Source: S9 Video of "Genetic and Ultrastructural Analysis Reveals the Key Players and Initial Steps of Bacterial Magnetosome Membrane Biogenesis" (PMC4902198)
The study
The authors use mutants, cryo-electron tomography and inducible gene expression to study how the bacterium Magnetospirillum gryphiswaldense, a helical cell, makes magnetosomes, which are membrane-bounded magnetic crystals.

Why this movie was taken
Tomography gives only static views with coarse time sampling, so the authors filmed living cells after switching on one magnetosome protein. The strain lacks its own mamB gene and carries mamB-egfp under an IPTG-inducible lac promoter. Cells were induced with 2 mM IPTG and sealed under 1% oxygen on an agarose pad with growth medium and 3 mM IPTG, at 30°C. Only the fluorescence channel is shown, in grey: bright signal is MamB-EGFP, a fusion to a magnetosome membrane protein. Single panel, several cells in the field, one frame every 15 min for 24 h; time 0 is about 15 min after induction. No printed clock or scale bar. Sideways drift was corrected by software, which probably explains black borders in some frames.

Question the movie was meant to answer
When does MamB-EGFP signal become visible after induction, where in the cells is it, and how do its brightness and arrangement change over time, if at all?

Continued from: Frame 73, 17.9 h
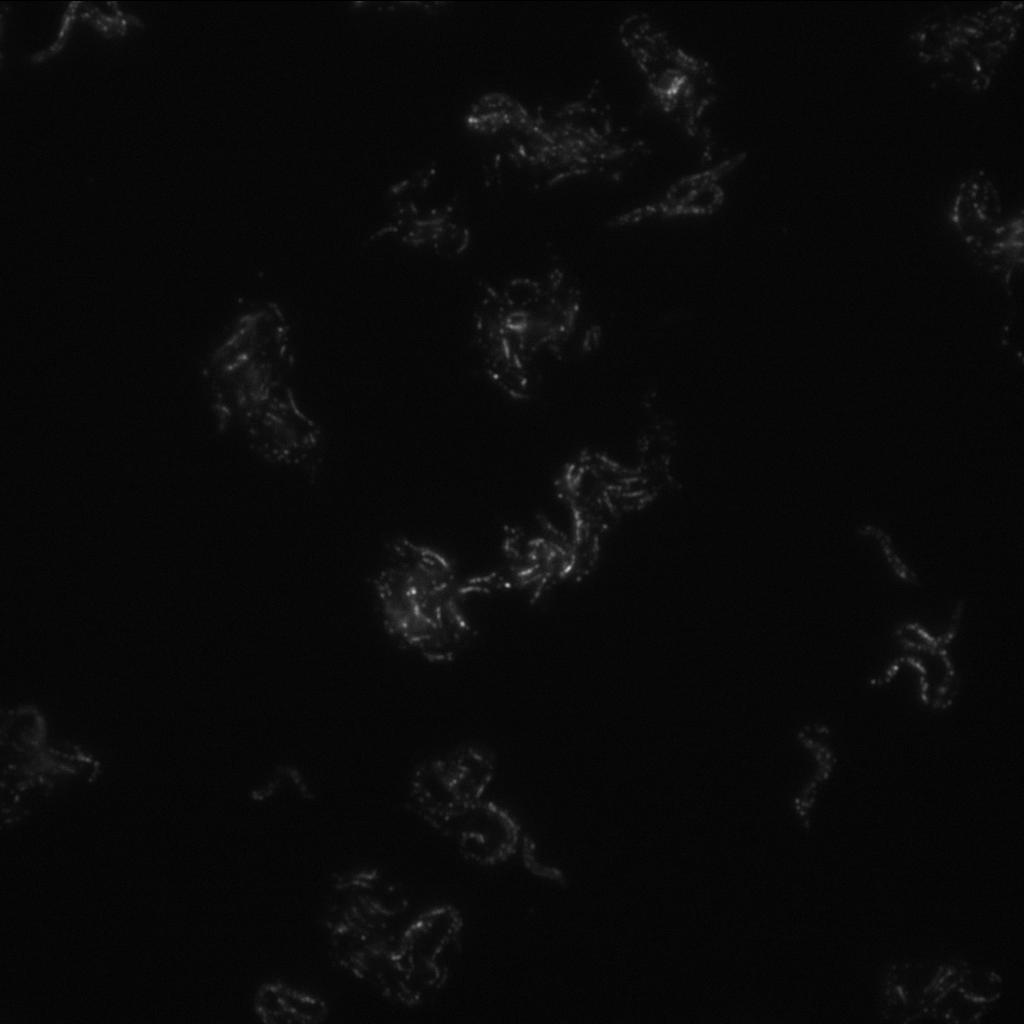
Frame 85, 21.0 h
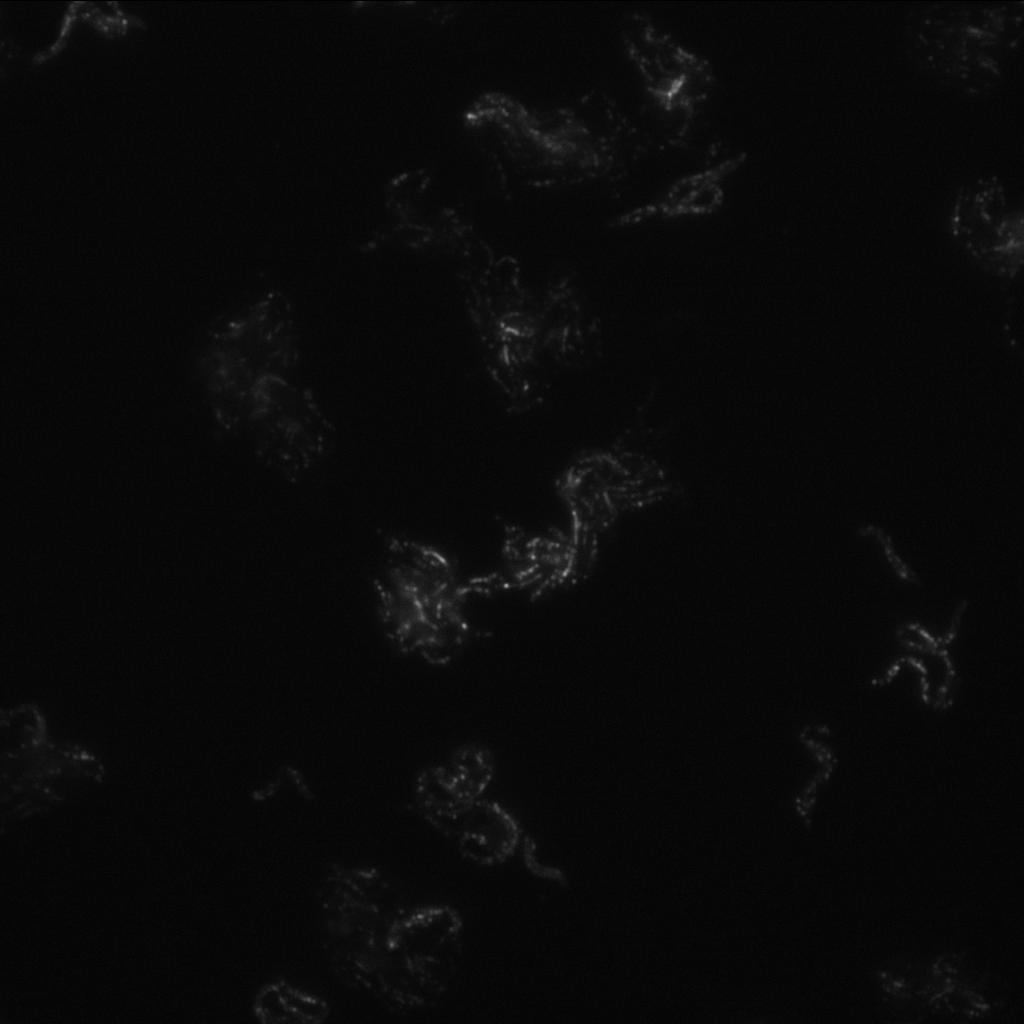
MamB-EGFP continues to fall in part of the population, but existing arrays are largely retained in the rest. The left-hand cluster loses nearly a fifth of its total signal and spreads; a long streak along its inner edge at about 19.5 h is lost in haze by 21 h. The small upper-left coil dims by about a quarter as it extends until its thin foci reach the upper-centre cluster. In that cluster the outer cells fade and spread, while a few bright central rods persist. Because totals fall, growth dilution alone is not enough: breakdown of MamB-EGFP, or signal lost as cells pile up out of focus, must add to it.

Cells within one group now differ sharply. At lower left, one curved, beaded cell stays in place and keeps its brightness while the cells packed against it dim by nearly a fifth and blur. Bleaching is shared and their surroundings are similar, so the difference probably lies in growth: a cell that has stopped growing keeps its MamB, while growing sisters dilute theirs.

The diagonal pair and its lower neighbour keep almost all their signal, and the pair's upper end broadens into several curved, nearly parallel streaks. These fit arrays in sister cells packed side by side, though no boundaries are visible.

The looped, forked and other stalled cells keep their outlines and more than nine tenths of their signal, so bleaching is minor and assembled MamB is probably stable there.

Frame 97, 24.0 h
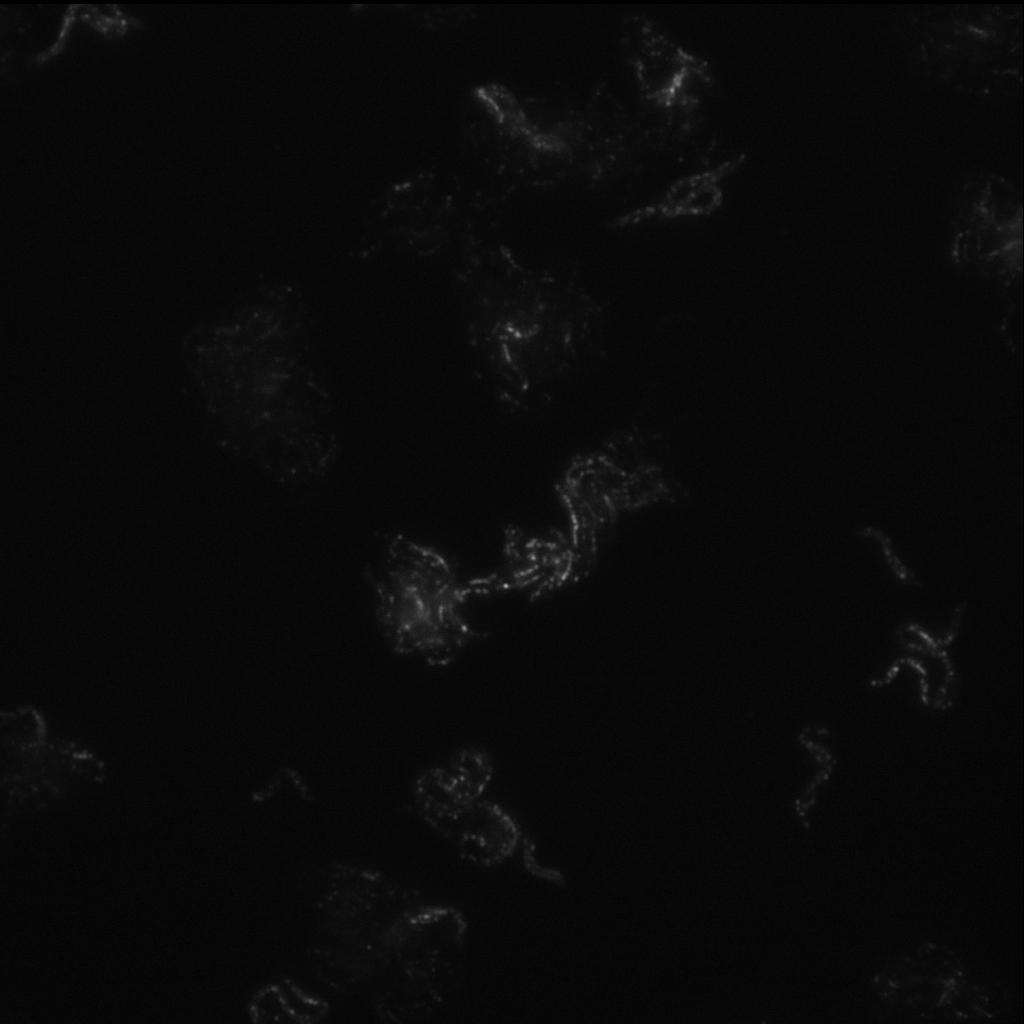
The remaining MamB-EGFP is being spread thinner in growing cells while a few non-growing neighbours keep theirs. In the left-hand cluster, signal per area falls by about a quarter over this interval. Part of this is spreading, as the cluster widens by about 15%, and part is net loss, since its total also falls by about a tenth, until mostly weak scattered foci remain. The small upper-left coil and the outer cells of the upper-centre cluster also dim. Slow synthesis, turnover of the fusion and defocus in piled-up cells may all contribute.

The diagonal pair keeps nearly all its total signal, but its broad upper end loses some parallel streaks, while a long curved array persists along its inner side. The pattern repeats elsewhere: in the upper-centre cluster the same few rods stay bright and nearly in place, and in the lower-left and top clusters one long beaded cell stands out as its packed neighbours fade to haze. These are probably cells that have stopped growing and so keep their older MamB.

The looped and forked cells again hold outline and pattern, supporting stable assembled MamB. Across 24 h, MamB-EGFP went from scattered foci to multiple short arrays, with no single midcell chain resolved.

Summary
MamB is a membrane protein needed to build magnetosome compartments, and these *Magnetospirillum* cells received it only by induction. At the start nearly all showed only weak, even signal, probably mostly autofluorescence, because one cell that never brightened stayed near that level. Weak foci appeared in about half the cells by 0.5 h and in all but one by 2 h, so new MamB probably joined partners already in the inner membrane. Until about 13 to 14 h, growing cells gained signal faster than they diluted it, and foci became brighter and more numerous.

From about 9 to 15 h, growing cells arranged much of this MamB into short arrays along their axes. MamK probably aligns MamB-bearing compartments, but neither MamK nor membranes are visible here. After 14 h the population diverged. By 24 h the left-hand cluster had lost about half its peak total signal, whereas the diagonal and central groups lost only about a tenth and many stalled cells 10 to 20%. Dilution by growth cannot lower a cluster's total, so slowed synthesis with breakdown of the fusion, or light lost as cells pile up out of focus, must contribute.

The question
The movie answers this mostly. Timing is clear: a rare focus is present at 0 h, about half the cells have one at 0.5 h (about 45 min after induction), 14 of 19 at 1 h, and foci are widespread at 2 to 3 h. EGFP maturation may hide earlier protein. MamB-EGFP sits at many sites nearly from pole to pole, as at 6.1 h. Brightness rises to about 13 to 15 h in growing cells and to about 7 to 9 h in the earliest cells to stall; it then falls strongly in some clusters and little in others (17.9 and 24.0 h). Foci increasingly give way to multiple short arrays, clear at 12.1 and 17.9 h. No single midcell chain is resolved. Fluorescence alone cannot show when membranes invaginate or whether arrays contain finished magnetosomes, and overlapping cells prevent counts per cell.

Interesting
First, cells in one field, and even in one packed group, diverge: at lower left a single beaded cell keeps its signal from 18 to 24 h while its neighbours fade. Illumination is shared and the surroundings are similar, so bleaching or crowding is an unlikely cause. Assembled MamB may be long-lived where growth has stopped and passed unevenly to descendants. I am fairly confident of the contrast, less of the cause. Inducer washout or photoconvertible MamB, with a membrane dye and lineage tracking, would separate inheritance from new synthesis.

Second, the arrays stay short and numerous. In iron-starved wild-type cells given iron, scattered crystals gathered into one midcell chain between about 2.5 and 6 h, whereas impaired MamK left several shorter chains (PMC5059902). Here, without enough magnetite, or with a partly functional fusion, compartments might align but not gather. This is speculative, and packed sisters may mislead. Deleting mamK, varying iron and correlating fluorescence with cryo-tomography would test it.

Third, some clusters lose total signal although IPTG was in the pad. Expression may decline as nutrients or oxygen run short, and unassembled fusion may be degraded. Confidence in either is low, because piled-up cells defocus. A constitutive fluorescent control, Z-stacks and MamB immunoblots would distinguish these.

